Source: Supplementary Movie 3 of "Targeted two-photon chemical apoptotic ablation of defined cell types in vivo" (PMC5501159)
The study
The authors label nuclei in the cortex of living mice with the DNA-binding dye Hoechst 33342, use a two-photon laser to bleach the dye in single chosen cells (an 8 × 8 µm region at 775 nm, for seconds), and follow what happens to those cells and their surroundings.

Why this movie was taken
It is part of the basic description of how neurons respond to the bleaching. A Thy1-YFP mouse is imaged through a cranial window, under anaesthesia, with a two-photon microscope. YFP (shown green) fills the cytoplasm of a subset of neurons, including cortical pyramidal cells, so cell bodies and processes are visible. The frames shown are a single panel with YFP only; the dye is not displayed. The same field is shown again at later times, labelled from "Before" to "Day 3" (the caption says over 2 days; the interval between images is not stated). Yellow arrows mark "Targeted Cells" and red arrows mark "Processes". Scale bar 25 µm.

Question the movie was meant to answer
Does the shape or YFP signal of the targeted neurons, their processes, or neighbouring cells change after the bleaching, and if so when and where?

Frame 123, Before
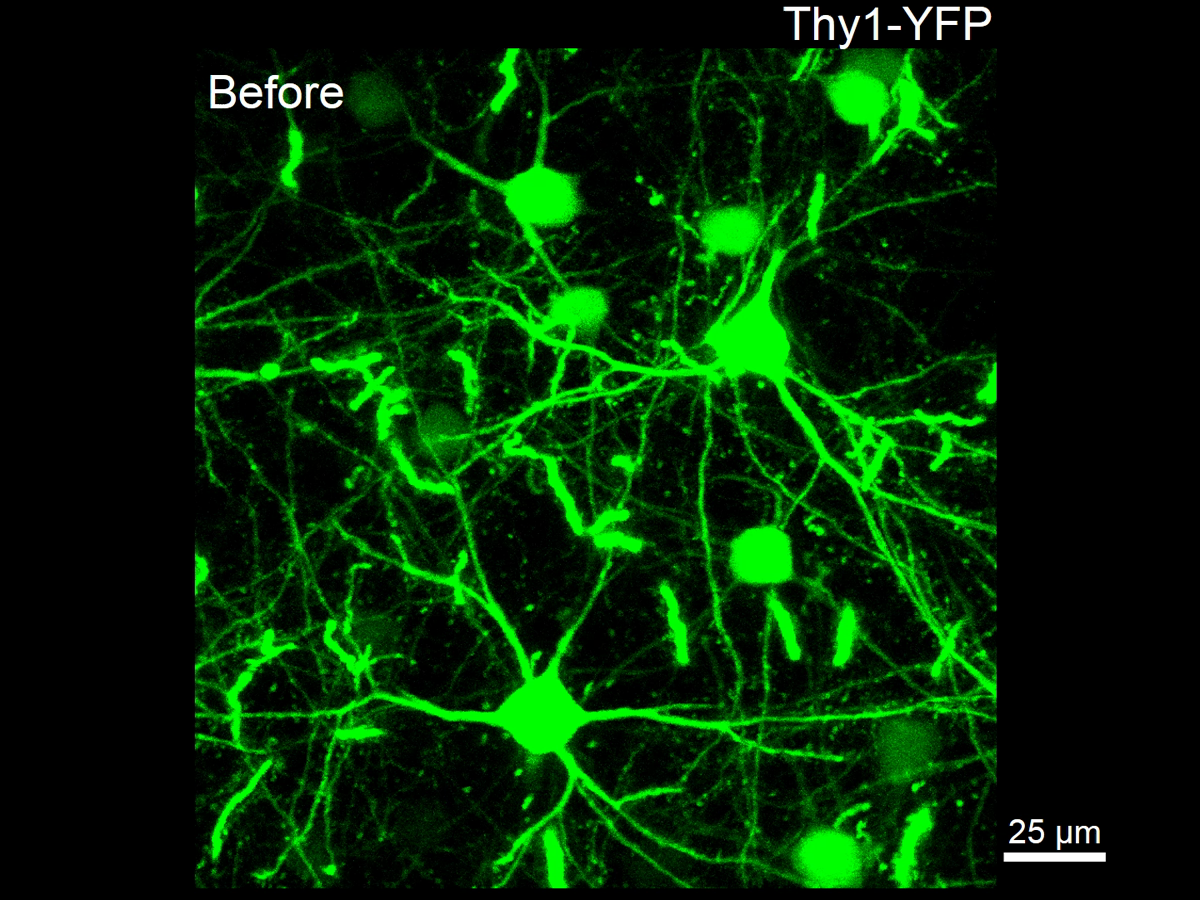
These are neurons in the living mouse cortex, a subset of which fills with soluble YFP under the Thy1 promoter. YFP diffuses through the cytoplasm, so it reports each cell's volume, the continuity of its processes and, indirectly, whether its membrane holds. Two large pyramidal-type somata each send out several tapering, branching dendrites that collect synaptic input. Smaller rounded somata show fewer processes in this volume, and faint ones probably express little YFP or lie out of focus. The short, thick rods are probably stretches of apical dendrites, many from deeper neurons, caught as they climb toward the pia. Fine fibres and puncta between them are probably thin dendrites, axons, boutons and spines.

The experiment will bleach Hoechst in the nuclei of single cells. Excited DNA-bound dye can generate reactive oxygen species and damage DNA, so a cell could enter a slow, regulated death, whereas direct heating or membrane rupture should act quickly and could harm neighbours.

At baseline the neurons look healthy: somata are full with smooth outlines, and the main dendrites run continuously without the serial beading typical of injury. No targets are marked yet. The brightest somata look saturated, so shape will reveal early change better than a modest loss of YFP.

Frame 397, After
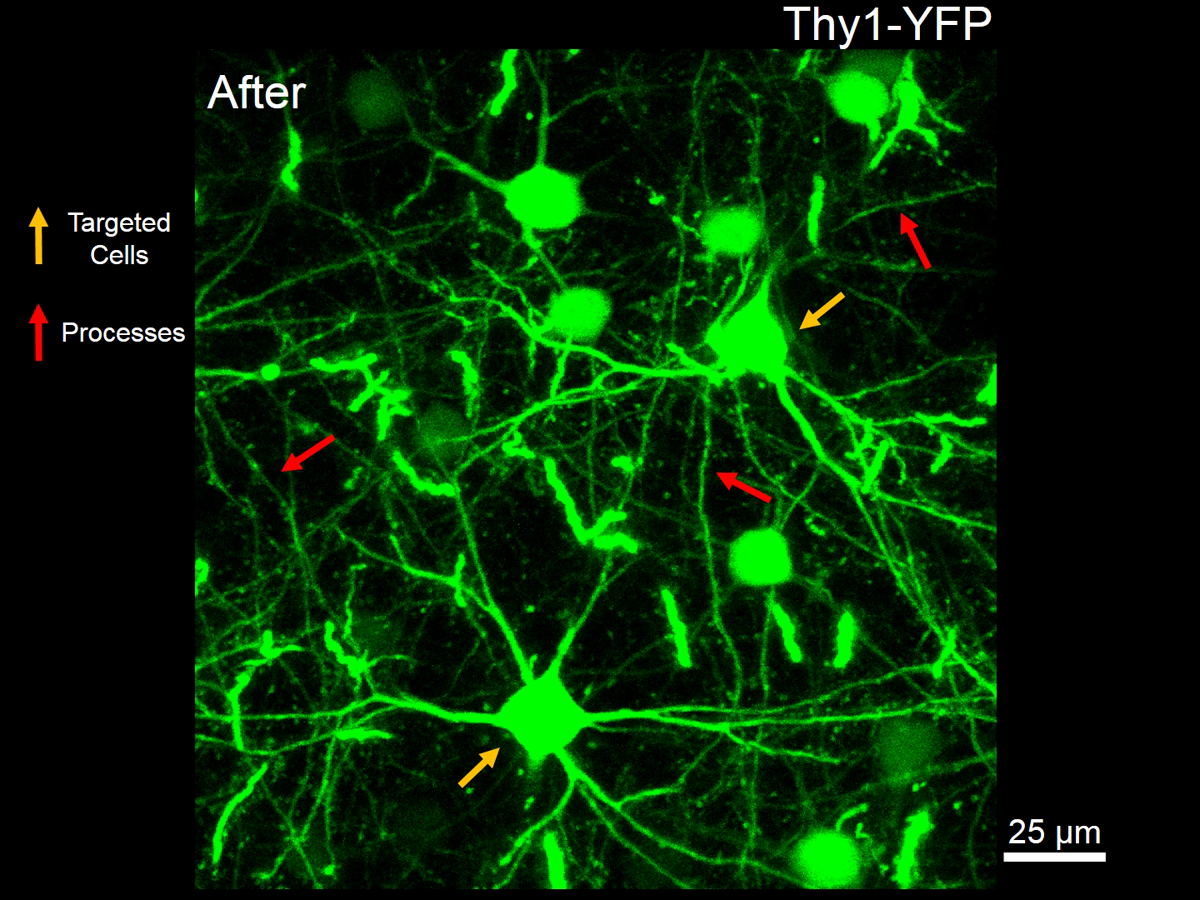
The two large pyramidal neurons, now marked as targets, have taken the bleaching without visible structural injury. Their somata keep their width of about 20 µm and smooth edges, and their main dendrites remain continuous and unbeaded. Retained YFP argues against gross membrane rupture, since a torn cell would quickly leak this soluble protein, and the lack of swelling or beading argues against acute osmotic or excitotoxic collapse. The marked thin processes also persist. At least two of them lead back to the upper target, so they report on the far reaches of a bleached cell rather than on bystanders. Neighbouring somata persist too, so no collateral damage shows at this resolution.

The upper target's apical trunk and the base of the marked process leaving it look dimmer and thinner. An untargeted soma nearby looks fuller and brighter at the same time, so a small shift in focal depth is the likelier cause.

Any damage is probably still confined to the nucleus, as oxidized or broken DNA that cytoplasmic YFP cannot report. A regulated death programme would need time to reach the cell's shape, so these intact cells are not yet shown to be unharmed.

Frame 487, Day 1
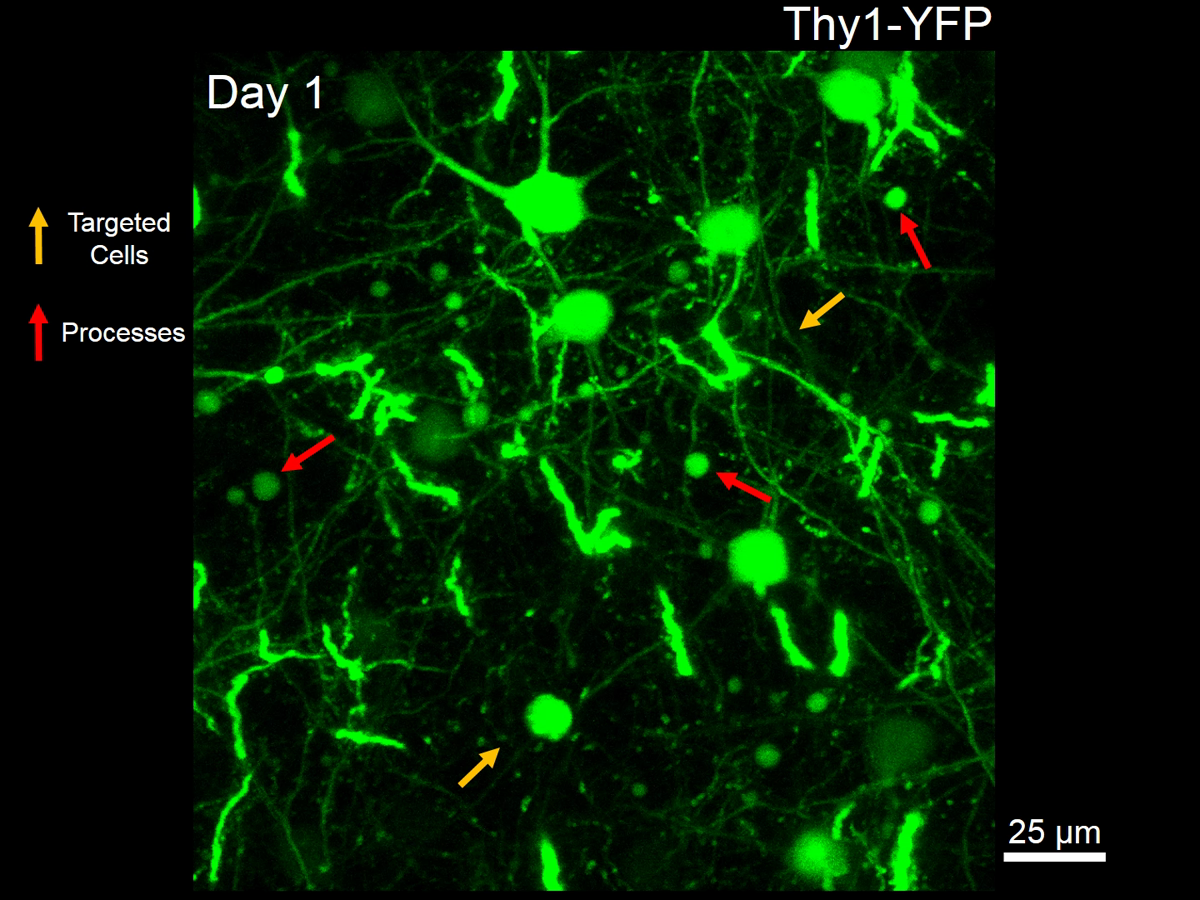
Both targeted neurons have undergone delayed, cell-restricted collapse. The lower one has pulled down from a multipolar soma about 20 µm across to a smooth sphere of roughly 11 µm, and nearly all its dendrites are gone. The upper soma is missing from its site, either already cleared or shrunken out of the plane, and its apical trunk and thick basal dendrite have gone with it. The thick branch left there probably belongs to another neuron, because a short stub beside the soma and a thin dendrite running on from it were already visible while the target was intact.

YFP-filled spheres, mostly about 3 to 7 µm, now lie around the targets and far out along their former arbors, including all three marked process sites. They are probably dendrites that broke up and resealed, which suggests the marked processes belonged to the dying cells.

Shrinkage and fragmentation with YFP retained fit apoptosis better than lysis, probably triggered by nuclear DNA damage, though caspase activity is not shown. Most neighbouring somata and the rod-like dendrites persist at their former size, arguing against diffuse heat or toxic spillover. One untargeted soma, about 70 µm from the lower target, looks smaller and dimmer, so either a slight tilt in depth or an early bystander effect is possible there. Microglia and astrocytes, unlabelled here, probably engulf such debris. The order of soma and dendrite loss falls within the unsampled gap.

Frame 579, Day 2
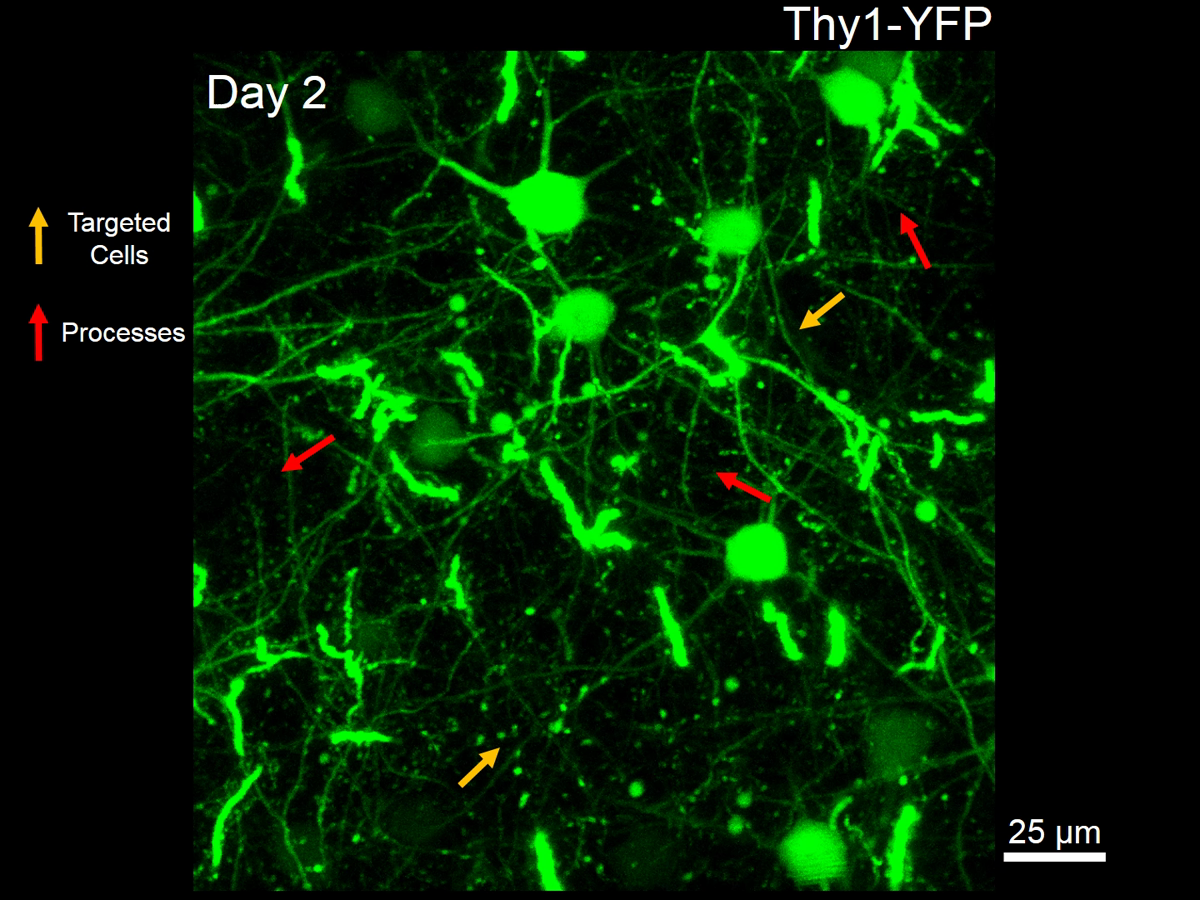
The dead neurons' remains are now being cleared. The lower target's 11 µm rounded corpse is gone, leaving at most a clump about 3 µm wide, and the YFP spheres at all three marked process sites have gone too. The upper target's site is still empty, which makes real loss likelier than a soma slipping out of the plane.

Microglia and astrocytes, unlabelled here, probably engulfed this debris. YFP fluorescence falls in acid, so a fragment could go dark in a phagosome before it is digested. Late membrane rupture and leakage would look similar. More than half of the larger spheres have vanished while about seven hold their positions, as expected if fragments are sealed and removed piece by piece. A few spheres appear where none was visible before, so fragments may also be carried several micrometres or come into the focal plane.

Small puncta now surround the lower target's site. They may be corpse fragments, but puncta look more conspicuous across much of the field, so a slight change in depth or brightness could reveal existing boutons. The untargeted soma that looked shrunken and dim on Day 1 is nearly full-sized again, which fits a focal change rather than dying. The other neighbouring somata stay full, and a thin dendrite from one still runs toward the vacated site, so a day of nearby death and clearance has caused no visible bystander degeneration.

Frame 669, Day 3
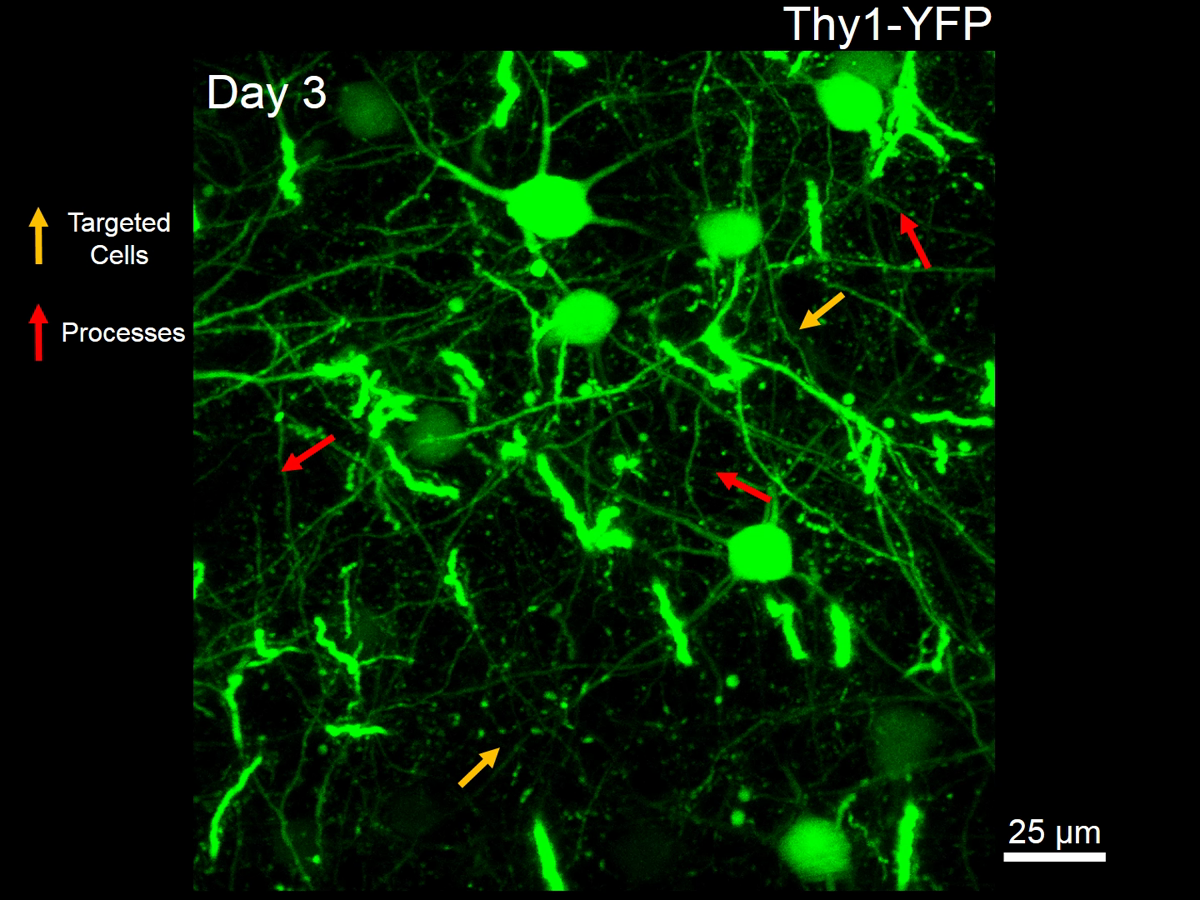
Clearance of the dead neurons continues, now at the level of leftover fragments. Several YFP-filled spheres present on Day 2 are gone, including large ones beside the neighbouring somata and among the dendrites below the upper target's site, while others hold their positions. This patchy loss fits phagocytes, unlabelled here, taking up sealed fragments one at a time, though fragments leaking YFP or small depth shifts could remove some from view. Around the lower target, the bright puncta are fewer and fainter, which makes it likelier that some were corpse debris rather than boutons.

Neither target has reappeared and no dendrites have regrown at the marked sites, so the loss looks permanent over this period. Untargeted somata remain full and their dendrites continuous and unbeaded. Some of these dendrites look clearer, probably from a slight focal change rather than growth. Death has therefore stayed confined to the targeted cells among the YFP-labelled neurons, with no visible secondary degeneration even as debris is removed. Subtle synapse loss and glial reactions would escape this view.

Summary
Soluble YFP fills a subset of cortical neurons, so it shows their volume, continuity and, indirectly, membrane integrity. Before bleaching, both pyramidal targets had full somata about 20 µm across and continuous dendrites. Just after, they and their neighbours were structurally intact, so any injury was probably still confined to the nucleus. By Day 1 both targets had collapsed. The lower was a sphere about 11 µm across, the upper soma was gone, and YFP-filled spheres, probably resealed dendrite fragments, lay where processes had run. By Day 2 the lower corpse and the spheres at the marked sites had disappeared. By Day 3 more spheres were gone, though some remained. This sequence fits a delayed, apoptosis-like death probably started by photochemical DNA damage, followed by piecemeal clearance, probably by unlabelled glia. Neighbouring labelled neurons survived with their somata and dendrites; one soma looked small and dim on Day 1 but was nearly full again by Day 2, probably a focal effect. The labels reach Day 3 while the caption says two days, so the exact interval is uncertain.

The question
Yes, the targeted neurons and the marked processes change, but not at once. The After frame shows intact somata and dendrites, with no clear YFP loss. Day 1 shows soma shrinkage or loss and replacement of processes by spheres, far from the somata as well as near them. Days 2 and 3 show these remains disappearing. Labelled neighbours show no lasting degeneration. The movie answers clearly whether and where shape changes, but only partly when, because onset falls between After and Day 1. In the paper's companion calcium movie, a bleached neuron is already calcium-loaded and round, about 14 µm across, at 2 hours and about 12 µm at 6 hours, so in that cell the change began within hours. YFP intensity is poorly measured because bright somata look saturated, and subtle synaptic or unlabelled-cell effects are invisible. With two targets and no bleached, dye-free control in this movie, cause and mechanism are not settled here. The companion microglia movie does show processes converging on a thermally ablated cell within minutes but not on a dye-bleached one, which argues against acute burning.

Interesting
The two targets may have died or been cleared out of step: on Day 1 the upper soma was absent while the lower corpse remained. Delivered dose, nuclear damage or local phagocyte access could differ. I am only moderately sure of the difference, since a shrunken upper corpse could have left the imaged depth. Hourly full-depth stacks with measured dye loss and labelled microglia would settle it.

About eight YFP spheres seem to hold position from Day 2 to Day 3, while others vanish, and a few had appeared at new places on Day 2. Survivors may be sealed fragments not yet engulfed or acidified, and new ones may be fragments moved by phagocytes or by a change of focus. I am moderately sure of the persistence, less of its meaning. An acid-insensitive cytoplasmic reporter, with labelled microglia and astrocytes, could distinguish uptake from quenching.

A thick branch at the upper target's site persists through Day 3 and seems to connect to a neighbouring soma. Parts of it were visible beside the target before it died, so it probably belongs to that neighbour, which would mean a dendrite in close contact with a dying cell survived. Ownership is uncertain in this projection or plane. Multicolour labelling and full depth stacks could trace it, and spine counts could reveal hidden synapse loss.

